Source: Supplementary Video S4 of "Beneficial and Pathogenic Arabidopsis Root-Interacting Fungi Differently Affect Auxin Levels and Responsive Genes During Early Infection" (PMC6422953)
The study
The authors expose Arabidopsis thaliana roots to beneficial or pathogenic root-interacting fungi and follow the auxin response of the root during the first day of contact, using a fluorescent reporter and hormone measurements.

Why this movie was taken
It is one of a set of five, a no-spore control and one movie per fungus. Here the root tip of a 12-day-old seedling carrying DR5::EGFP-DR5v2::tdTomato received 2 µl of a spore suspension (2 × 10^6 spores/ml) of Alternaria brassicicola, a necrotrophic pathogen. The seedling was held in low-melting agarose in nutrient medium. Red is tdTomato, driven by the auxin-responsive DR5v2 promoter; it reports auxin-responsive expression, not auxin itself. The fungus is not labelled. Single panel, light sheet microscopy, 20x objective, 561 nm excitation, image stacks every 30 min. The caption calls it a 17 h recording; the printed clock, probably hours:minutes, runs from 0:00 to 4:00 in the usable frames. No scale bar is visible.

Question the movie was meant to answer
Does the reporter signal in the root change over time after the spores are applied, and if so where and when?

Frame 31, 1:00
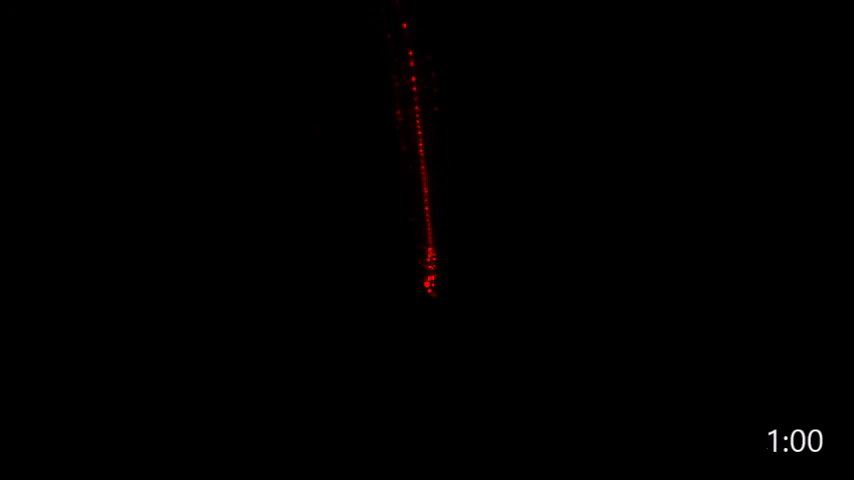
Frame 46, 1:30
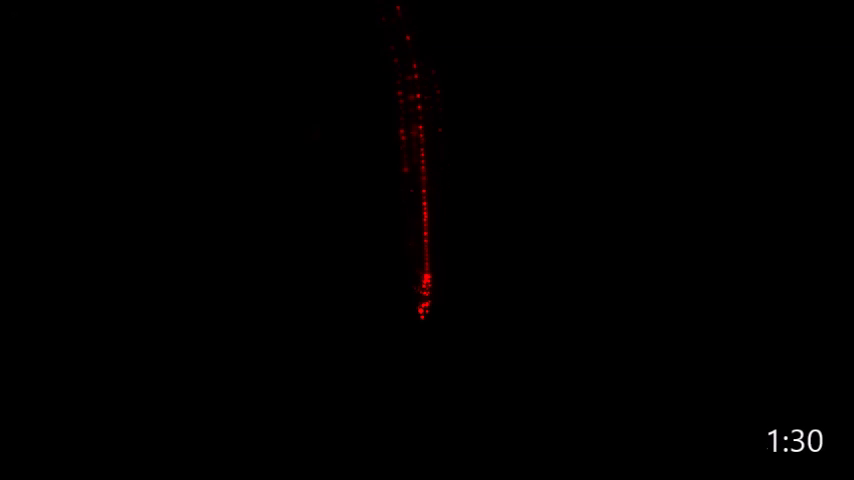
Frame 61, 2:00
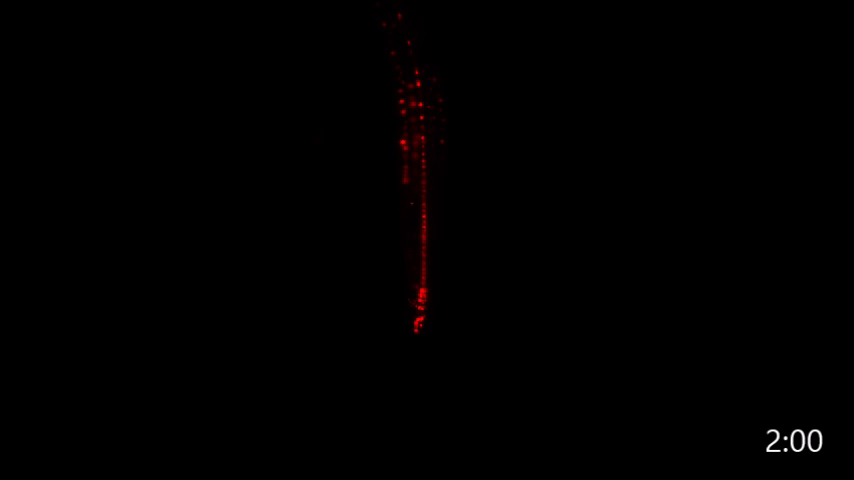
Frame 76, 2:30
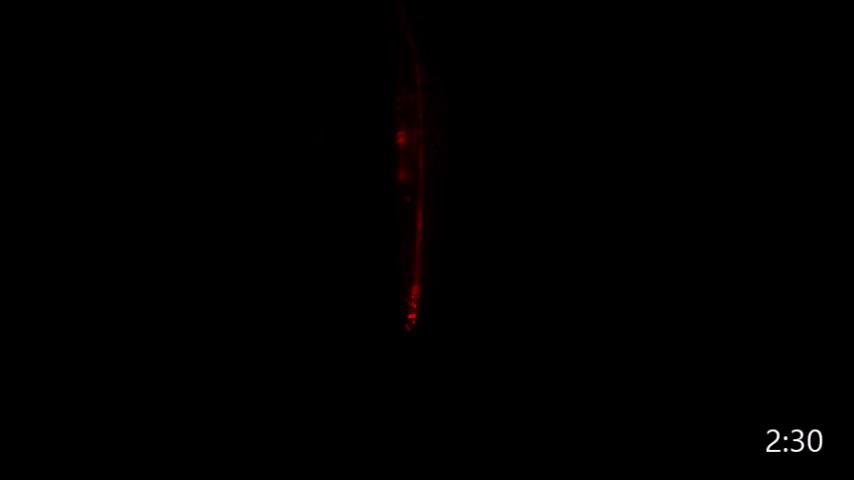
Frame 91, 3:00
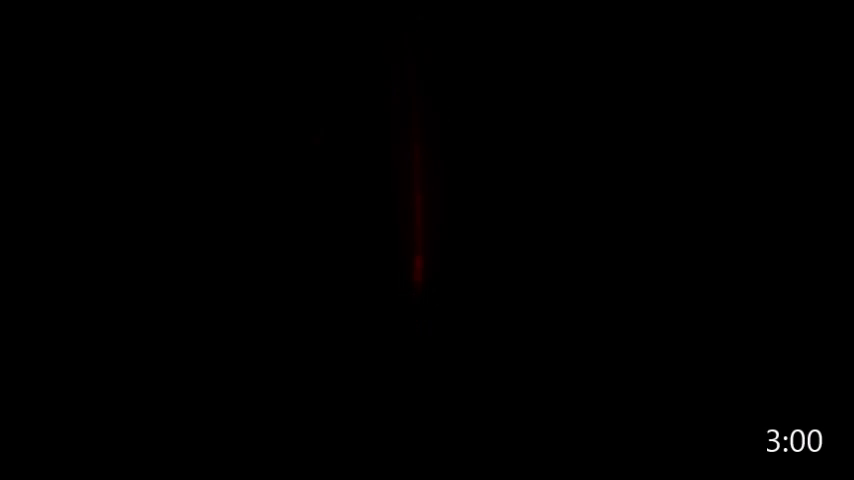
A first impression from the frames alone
Root-wide loss of nuclear reporter within about an hour, with apical nuclei outlasting strand nuclei. Seen: at 2:00 most strand, outer and apical nuclei are distinct. At 2:30 the strand is a thin continuous thread while the apex still holds separate nuclei. At 3:00 the apex is one dim patch. Inference: a failure of nuclear compartments moves through the organ and reaches the niche and cap last, either because vacuolated cells are more fragile than small meristem cells or because an agent arrives from the older side. Established: a stable nuclear protein should not disappear this fast by promoter shutdown alone, and nuclear tdTomato escape accompanies death in root cap cells. The strand staying thin argues against simple defocus. One caution: the strand was also partly line-like at 0:00, so a continuous line alone is not proof of leakage.

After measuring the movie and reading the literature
Root strand nuclei blur before tip nuclei
In 2 of 2 filmed roots given spores of a disease-causing fungus, the red auxin-response marker stopped showing separate nuclei in the central strand while tip nuclei were still distinct, and the tip nuclei then vanished too; this looks more like cell death than a switched-off auxin response, but no test of cell death was made.

What is missing comes first: no viability dye, no constitutive nuclear marker and no raw stacks, so death and nuclear leak are inferred, and each movie is one root.

The reporter sits in nuclei, so a healthy root looks like a string of beads ending in a cluster at the niche and cap. After Alternaria spores the beads of the strand merge into a smooth line at 2:30 while the apex still shows separate nuclei; by 3:00 the apex is one patch. Graininess agrees: strand 0.23 to 0.10, apex 0.34 to 0.37, then both collapse. The line is wider than the beads, not merely thin. Brightness does not follow the same order: the apex dims about as much as the strand in that interval, and the paper's tip trace even falls first.

Blurring the 2:00 image enough to smooth the strand also smooths the apex, which did not happen, and an off-root speck stays the same. A local tilt cannot be excluded.

The order repeats with Verticillium: the strand smooths between 1:00 and 2:00, apical nuclei stay bright until 3:30 and are lost by 5:00. That makes 2 of 2 pathogen roots, against 0 of 2 assessable others: control keeps its beads and P. indica gains signal; M. hyalina cannot be judged. A warning: a speck in the Verticillium movie is seen only from 2:00 to 3:30, close to the two steps, so a shift of plane is possible.

With gain, the dark Alternaria frames show a dim root whose tip retreats about 92 pixels between 2:30 and 4:00, while the speck moves at most 8. Shortening with no nuclei fits loss of turgor and death (inference). In Verticillium the retreat is only about 20 pixels and may be drift.

The source reports disappearance by 3 and 6 h as inhibition of the reporter, and its Discussion mentions tissue destruction, not shown, and toxin-induced death. Death is therefore not new. The order and retraction are not described. Figure 3A's early Verticillium panels seem out of sequence with the movie (by eye).

Release of nuclear proteins during death is known from root cap cells. Alamethicin, another fungal product, hits the apical meristem preferentially, so apex-last is not general. Why the apex keeps its nuclei longer is untested: small-vacuole cells may resist, an agent may arrive from older tissue, or brighter nuclei may simply stay visible longer. Dye, constitutive marker and raw stacks from several roots would settle it.

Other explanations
1. Global defocus (about 5% at 2:30 in the main movie). Synthetic blur of the 2:00 frame that brings strand CV to about 0.10 (sigma 2-3 px) also drops apex CV to 0.12-0.17; the real apex was 0.37, and the speck was unchanged. Not run on V. dahliae, and no check after 3:00.
2. Local tilt or plane shift, strand leaving the sheet while the tip stays in it (about 25% as main cause of the smoothing). For: widening strand, blurred outer nuclei, and the V. dahliae speck that appears and fades near the two steps. Against: the strand does not refocus, and both roots end without nuclei. Raw stacks needed; cannot be run.
3. Promoter shutdown or auxin fall (about 5%). Predicts dimming nuclei rather than smooth strand and shortening; whole-root IAA about 3-fold up with A. brassicicola at 1 day, though much later and by another inoculation.
4. Bleaching (below 2%). Control total stable for hours, then rises.
5. Brighter, larger apical nuclei remain visible longer after equal leakage (about 25% as cause of the order in A. brassicicola, where both zones dim alike; about 10% in V. dahliae, where apex brightness is kept).
6. Acidification or quenching of tdTomato as part of the later fade: not excluded.

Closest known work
PMC6422953 (source; opened): same movies and loss of signal, toxin and cell death suggested; no order, smooth strand or retraction described.
Nearest mechanism, PMC7615778 (opened at passages): developmental death in Arabidopsis root cap; nuclear-localized GFP/tdTomato leaves the nucleus abruptly at envelope breakdown, before dye entry and vacuole collapse. Same kind of readout; single cells, no pathogen, no order along the organ.
PMC6086028 (opened at passages): the Trichoderma peptide alamethicin permeabilises Arabidopsis apical meristem and epidermis, sparing root cap and basal meristem. Also zone-dependent fungal toxicity, but the apex is the sensitive part.
PMC13181395 (search opening only): cortex death before stele death and shrinkage in drought soybean roots.
Left as new: the strand-before-apex order in 2 of 2 pathogen-treated roots and the shortening in one. Searches found nothing closer.

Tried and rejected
Global defocus at 2:30 by synthetic blur (rejected for the main movie); bleaching by control total (rejected); stage drift by off-root speck (rejected as cause of the main-movie retraction); held frames (15 per time point, not an artefact). Dropped claims: a front moving through the strand is not resolved in A. brassicicola, which fails within one 30 min interval, so only two steps are supported; retraction in V. dahliae is too small to separate from drift; growth slowing before loss is not pathogen-specific, since the control tip also slows. The graininess index differs between healthy roots (control apex 0.18-0.34, strand 0.31-0.38), so only changes within a root are used. Micrometre values not used: the figure scale bar and the stated zoom give different pixel sizes.

